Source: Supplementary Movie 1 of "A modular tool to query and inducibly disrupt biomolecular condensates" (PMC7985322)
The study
The authors use chemical dimerizers to make a second protein bind to proteins that form biomolecular condensates (membraneless, protein-dense compartments) in cultured mammalian cells, and test what this binding does to the condensates. Rapamycin makes the FRB domain and the FKBP domain bind each other.

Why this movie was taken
It is the first live test with FUS, a DNA/RNA-binding protein linked to ALS. HEK293T cells overexpress wild-type FUS carrying EGFP and two FRB domains (EGFP-FRB-FUS-FRB), at high levels to drive condensate formation, together with mCherry fused to one FKBP domain (mCh-FKBP). Left panel: EGFP, showing FUS. Right panel: mCh, showing the FKBP protein in the same field. Both are shown in grey. Rapamycin (333 nM) is added at 0 s. The printed clock runs from -100 to 500 s over 31 frames, so about 20 s per frame if evenly spaced. Spinning-disc confocal imaging, cells held at 33.5 °C. No scale bar in the frames shown.

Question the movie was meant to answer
Does the distribution of either protein change after rapamycin is added, and if so how, when and in which cells?

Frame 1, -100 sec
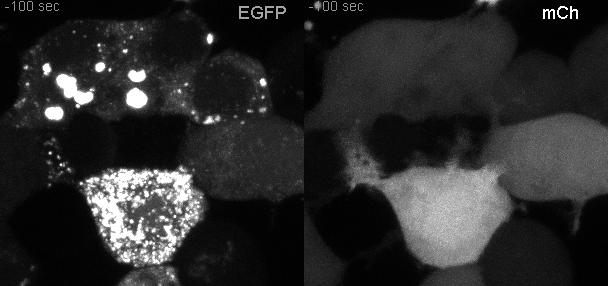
FUS is a DNA/RNA-binding protein that normally resides mostly in the nucleus. Its disordered, low-complexity region and arginine-rich segments make many weak contacts, so above a threshold concentration it separates into dense condensates that exchange molecules with a dilute pool. Overexpression pushes these HEK293T cells past that threshold. Rapamycin will bridge FRB to FKBP: each FUS carries two FRBs and can take up to two mCh-FKBP, but each mCh-FKBP has only one binding site, so it should load onto FUS without cross-linking it. The question is whether this load merely enters the condensates or also alters the contacts holding them together.

Before the drug, FUS is already condensed, to different degrees in different cells. The upper mass is probably two adjoining cells, since FUS leaves two separate dim areas in it, probably their nuclei. The left one holds several large, partly touching, irregular bodies plus small puncta; the right one holds a large, nearly round body beneath a cup-shaped one. The cell below is packed with small puncta around a sparser interior. In the small cell beside the upper pair, puncta ring a dim round area, probably the nucleus, suggesting cytoplasmic condensates. The cell to the right keeps FUS low and mostly diffuse with a fine grain of faint puncta, so it is probably near threshold. mCh-FKBP is diffuse everywhere, at levels that differ between cells but are similar in the upper two, with no enrichment at the condensates, as expected without a dimerizer.

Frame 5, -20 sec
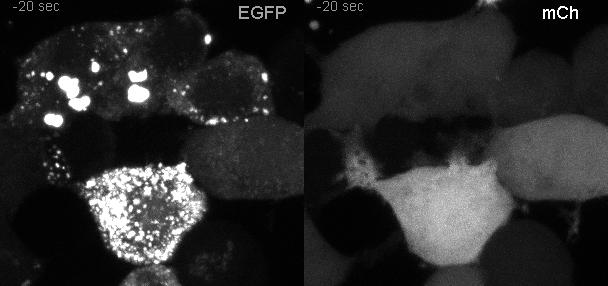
Without rapamycin, the FUS condensates persist as a stable population whose members move around. In the two upper cells the large bodies shift and change outline slightly, and neighbouring ones drift a little closer together. Yet bodies that touch or nearly touch keep their lobes and notches, and do not round up into single drops over these 80 s. Slow, viscous or partly gel-like material could explain this, as could contacts that only look close in one optical plane. The small puncta in the densely loaded lower cell rearrange from frame to frame, probably by diffusion and cytoplasmic motion, but their overall grain hardly changes, so there is no clear coalescence.

No cell loses its condensates, and the low-expressing cell to the right stays mostly diffuse with the same faint grain. mCh-FKBP also remains diffuse in every cell, with no enrichment at even the largest FUS bodies, so FKBP and mCherry alone have no evident affinity for them. This is the baseline: local movement is normal, whereas recruitment or widespread loss after the drug would be new.

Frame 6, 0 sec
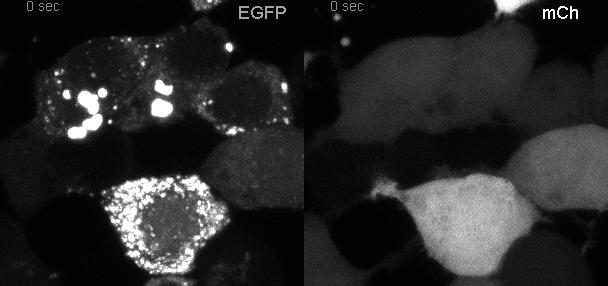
Rapamycin is just arriving, and neither protein has responded yet: FUS is still condensed in the same cells, and mCh-FKBP remains diffuse, with no enrichment at even the largest FUS bodies. The drug still has to mix, cross the membrane and bridge the two proteins.

The lower cell seems to have cleared its centre, but the whole field has shifted and both proteins show altered cell outlines, so this is probably a new optical plane caused by adding the drug, not dissolution. This plane reveals its organisation better: packed FUS condensates surround a smooth, round region with dim, diffuse FUS. That region is probably the nucleus, so most condensates here would be cytoplasmic, and the sparse interior noted earlier was probably a partial view of it. Overexpressed FUS probably exceeds nuclear import capacity, and nuclear RNA is known to help keep FUS soluble. mCh-FKBP fills both regions, so it is already available around these condensates.

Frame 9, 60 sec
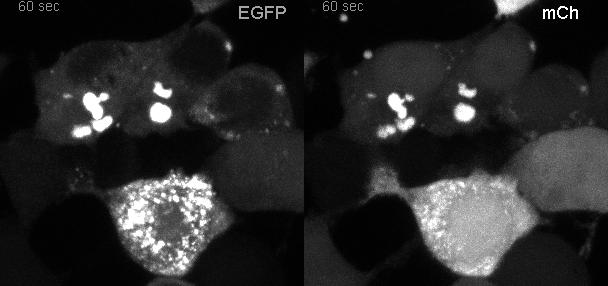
Rapamycin is now bridging the two proteins, and FUS condensates begin to dissolve as mCh-FKBP loads onto them. In both upper cells, mCh-FKBP is barely enriched at the large bodies at 20 s, clear by 40 s and strong by 60 s, and it loads to a similar level in the two cells. The surrounding cytoplasm loses mCh-FKBP while the probable nuclei keep more, so the condensates draw mainly on the cytoplasmic pool at first.

Most small FUS puncta in the upper pair fade between 20 and 40 s, and by 60 s diffuse cytoplasmic FUS has risen by about a third in the left cell, which favours release over a focus change alone. The small neighbour clears more gradually and still has puncta at 60 s. Bound mCh-FKBP probably adds soluble bulk that weakens FUS-FUS contacts; models of phase separation predict that one-site partners suppress it, even when bound outside the sticky segments (PMC8211317). Small condensates, with more surface per volume, would go first. The large bodies persist, though saturated signal could hide partial loss.

The two cells richest in mCh-FKBP lag. The lower cell's mCh-FKBP becomes clearly punctate only around 60 s, as FUS turns diffuse at its edges, and the low-FUS cell to the right loses its fine FUS grain only between 40 and 60 s. Abundant FKBP may soak up incoming rapamycin, and a bright diffuse pool could mask early recruitment.

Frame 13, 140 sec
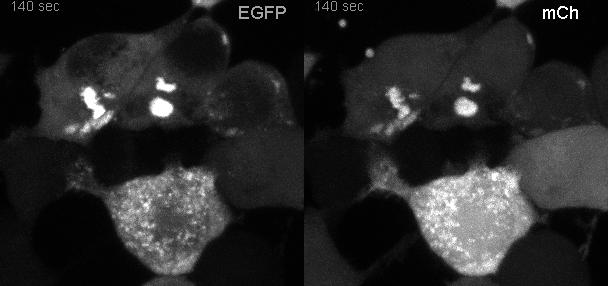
Rapamycin now drives FUS out of its condensates in the densely packed lower cell. Its FUS puncta dim sharply between 60 and 80 s, just as mCh-FKBP enrichment there strengthens, then fade more slowly into a more even cytoplasm. Loading thus accompanies dissolution. This cell's abundant mCh-FKBP could quickly occupy most FRB sites, tipping FUS below its condensation threshold. The FUS signal between its puncta does not visibly rise, however, so part of the dimming could be energy passing from EGFP to the mCherry bound beside it. The low-FUS cell to the right supports this caution: it becomes smooth by about 100 s while its EGFP falls by about a quarter and then holds steady, unlike progressive bleaching. Weaker puncta, still carrying mCh-FKBP, remain in the lower cell at 140 s, and its nucleus stays low in FUS.

The two upper cells, now separated by a dark boundary in both channels, begin to differ. In the left one, the lower bodies dim and break up from about 80 s while diffuse FUS rises. mCh-FKBP falls in these bodies too, suggesting that bound complexes leave together. The right neighbour's round body persists, its FUS still saturated though mCh-FKBP dims slightly. Larger bodies probably dissolve more slowly because they hold more FUS and need more FKBP.

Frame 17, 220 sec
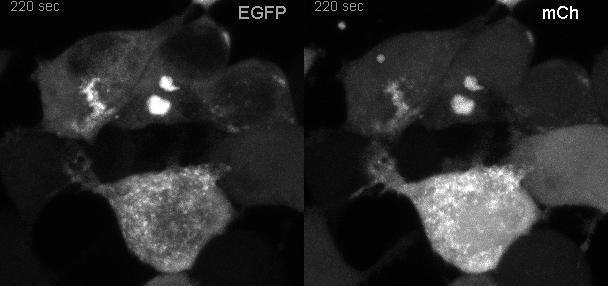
FUS now dissolves from the large bodies of the left upper cell, so large size slows dissolution without preventing it. Their saturated cores narrow from 140 to 180 s, then break into a ragged, lacy remnant by 200-220 s. Diffuse FUS in this cell holds steady at its raised level, and EGFP in the low-expressing cell is also steady, which argues against bleaching. mCh-FKBP fades from the same places, supporting release of bound complexes. Breaking up internally rather than shrinking as smooth drops suggests that these bodies were clusters of smaller condensates or unevenly cross-linked material.

The right neighbour's bodies stay dense, and its irregular upper one becomes more compact, so some material can still rearrange. A simple shortage of FKBP does not obviously explain their survival. The two upper cells began with similar mCh-FKBP, their bodies loaded to a similar level by 60 s, and the left cell had the larger area of condensed FUS. Older, stronger or more solid contacts are therefore at least as likely, though FUS saturation and the single plane hide the true FKBP-to-FUS ratio.

In the lower cell, the remaining FUS puncta blur into a finer, more even cytoplasmic pool. Its nucleus stands out less in FUS, through either a plane shift or some nuclear entry.

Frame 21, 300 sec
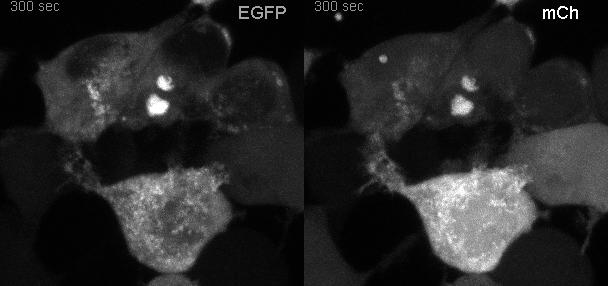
FUS continues to dissolve in the left upper cell, where the lacy remnant thins to a broken strand between 220 and 300 s. mCh-FKBP fades along the same strand, while diffuse FUS around it holds roughly steady, so bound complexes are probably still dispersing, more slowly as little dense material remains.

In the right neighbour, the large FUS bodies resist but are not inert. The upper one loses its tail and becomes notched by 280-300 s, and the lower one turns slightly more angular; the brightest area of each shrinks by about a tenth. Because the upper body was already cup-shaped before the drug, its notch could be the original hollow turning back into view as much as new, uneven erosion. Both still hold concentrated mCh-FKBP, so recruitment alone does not guarantee dissolution; too few FRB sites may be occupied, or their contacts may be stronger.

The lower cell changes little: its cytoplasm keeps a fine grain in both proteins, either residual small condensates or soluble complexes excluded by organelles. Its FUS-poor centre is again distinct, so the weaker nuclear contrast at 220 s was more likely a plane shift than nuclear entry.

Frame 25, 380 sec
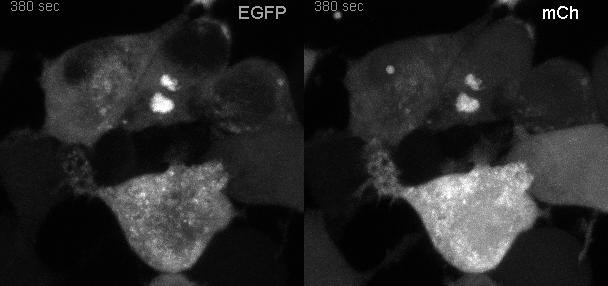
FUS has now almost completely dispersed in the left upper cell. Its last strand breaks into separate specks by 340 s and leaves only a faint granular pool by 380 s, with mCh-FKBP fading in step. The stepwise decline argues for continued dissolution, although a small plane shift near the end may exaggerate the last step.

In the right neighbour, the smaller upper FUS body narrows further as its notch deepens, leaving a lopsided remnant, and its brightest area falls by about a third from 300 s. The larger lower body keeps most of its outline but also slowly loses brightness. Steady EGFP in the low-expressing cell argues against bleaching, so this is probably slow FUS loss, or some drift out of the plane, though no clear rise in diffuse FUS surrounds the bodies. A fluid drop would be expected to smooth such a notch, so this material is probably viscous or gel-like. mCh-FKBP remains concentrated in both bodies, so being loaded has not been enough to dissolve them.

The lower cell keeps its fine grain. A few brighter FUS specks and weaker nuclear contrast appear only at 380 s, so the plane shift explains them better than renewed condensation.

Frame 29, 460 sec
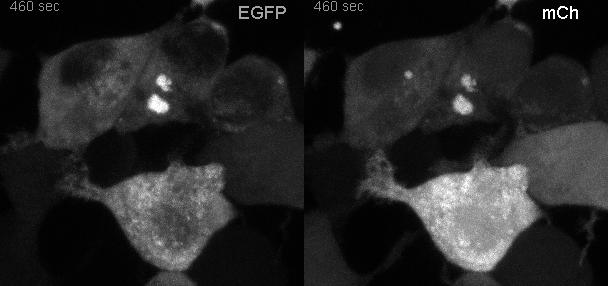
FUS in the left upper cell now approaches an evenly dispersed state: its faint cytoplasmic grain softens from 380 to 460 s in both proteins, and no dense bodies re-form. The release therefore lasts while rapamycin is present, although the nuclear outline broadens by 460 s, so drift in the optical plane may add to the smoothing. The round mCh-only spot drifting over this cell began at or beyond its edge around 0 s and crosses the nuclear area without a FUS counterpart, so it is not a FUS condensate and may lie on the cell surface.

In the right neighbour, the smaller upper FUS body splits into lobes, with one nearly detached at 440 s but close again by 460 s. This supports slow fragmentation along weak joints, perhaps between imperfectly fused condensates, though rotation could contribute. The larger body is now shrinking too, losing about a tenth of its area since 380 s. mCh-FKBP stays concentrated in both, so these bodies are being worn down slowly, if at all, despite being loaded.

The lower cell's brighter specks come and go while its fine grain persists, indicating a near-steady state rather than renewed condensation.

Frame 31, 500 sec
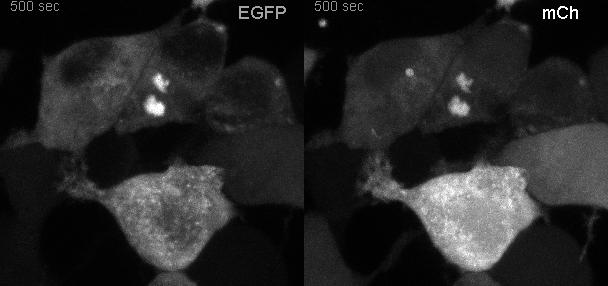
FUS has reached a split end state: still dispersed in the left upper cell and largely so in the lower cell, but held in the right neighbour's two bodies. These have nevertheless been losing FUS slowly: since 60 s the brightest area of the larger one has halved and its outline has shrunk by about a quarter, and it now gains a notch. This could be slow erosion, but rotation or a plane shift could also expose a cleft. The smaller body's lobes rearrange without separating, so fragmentation remains uncertain. mCh-FKBP remains concentrated in both.

In this cell's probable nucleus, mCh-FKBP has fallen by almost a third since rapamycin arrived, against less than a tenth in the low-FUS cell to the right. Unbound FKBP is probably leaking out of the nucleus and being caught by cytoplasmic FUS, so the nuclear pool may also supply the reaction, more slowly than the cytoplasm.

Across the movie, recruitment appears within about 40 s of rapamycin in the upper cells, and most condensates then dissolve over one to several minutes, unlike the stable baseline. The simplest reading is that bound FKBP makes FUS more soluble, with condensate size and material state probably setting the pace. Rapamycin without FKBP, or a non-binding partner, would be needed to exclude drug effects; testing reversibility would require removing the bound partner.

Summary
Overexpressed FUS condenses through many weak contacts, mainly in the cytoplasm here, and its condensates form a mobile but stable population from -100 to 0 s, while mCh-FKBP stays diffuse. Rapamycin then bridges FKBP to the FRB domains on FUS. mCh-FKBP is barely enriched at the large bodies of the two upper cells at 20 s and clearly enriched by 40 s; the lower cell follows at about 60 s. Small FUS puncta in the upper pair mostly fade by 40 s, in the small neighbour more gradually to about 80 s, and the faint grain of the low-FUS cell is gone by about 100 s. Those in the lower cell dim sharply at 60-80 s, leaving a finely grained cytoplasmic pool. In the left upper cell, large bodies break up from about 80 s, form a lacy remnant by 220 s and are nearly gone by 380 s, with both proteins dispersing together. Its right neighbour keeps two loaded, notched bodies to 500 s, though their brightest areas shrink by half or more. Bound mCh-FKBP probably weakens FUS-FUS contacts by adding soluble bulk, as models predict for one-site partners (PMC8211317); condensate size and material state probably set the pace.

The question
Yes, both proteins redistribute. mCh-FKBP moves from diffuse to condensate-bound within about 40-60 s, and FUS then shifts from condensed to largely diffuse over one to several minutes. The left upper cell shows this most completely (0, 220, 380 and 500 s), and the lower cell largely so. The small upper neighbour keeps faint specks, the right upper cell keeps two slowly shrinking bodies, and the low-expressing cell loses only a faint grain. The movie answers clearly for timing and direction, but only partly for cause and extent. It has few cells, one optical plane that shifts at 0 s, saturated early FUS signal, and no rapamycin-only control. Some EGFP dimming on binding could be energy transfer to mCherry, so the spreading of FUS is better evidence than its fading. The paper's second FUS movie, with a mutant mCherry on the partner, agrees: small puncta mostly disperse over several minutes.

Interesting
First, FUS released in the left upper cell stays out of the probable nucleus at 500 s, although FUS is normally nuclear. Import may be saturated, or the FRB at one end may mask the C-terminal nuclear localisation signal of FUS (PMC7881136). The exclusion is fairly certain, the cause a guess. Moving the FRB, or longer imaging with a nuclear marker, would test it.

Second, neighbouring cells with similarly large bodies diverge: one clears, the other resists. The two start with similar mCh-FKBP and load their bodies to a similar level by 60 s, so an FKBP shortage is not obvious; older, stronger contacts may be more likely. Large bodies also persist to 570 s in the second FUS movie while small ones disperse, so resistance is not a quirk of one cell. Measuring the FKBP:FUS ratio and condensate age across many cells, without saturation, would separate these.

Third, large bodies in the left cell become lacy instead of shrinking as smooth drops, and lobed or cup-shaped bodies failed to round up even before the drug, suggesting clustered or gel-like material. I am moderately sure, given the single plane. Photobleaching recovery before and after rapamycin, with three-dimensional imaging, would test it.

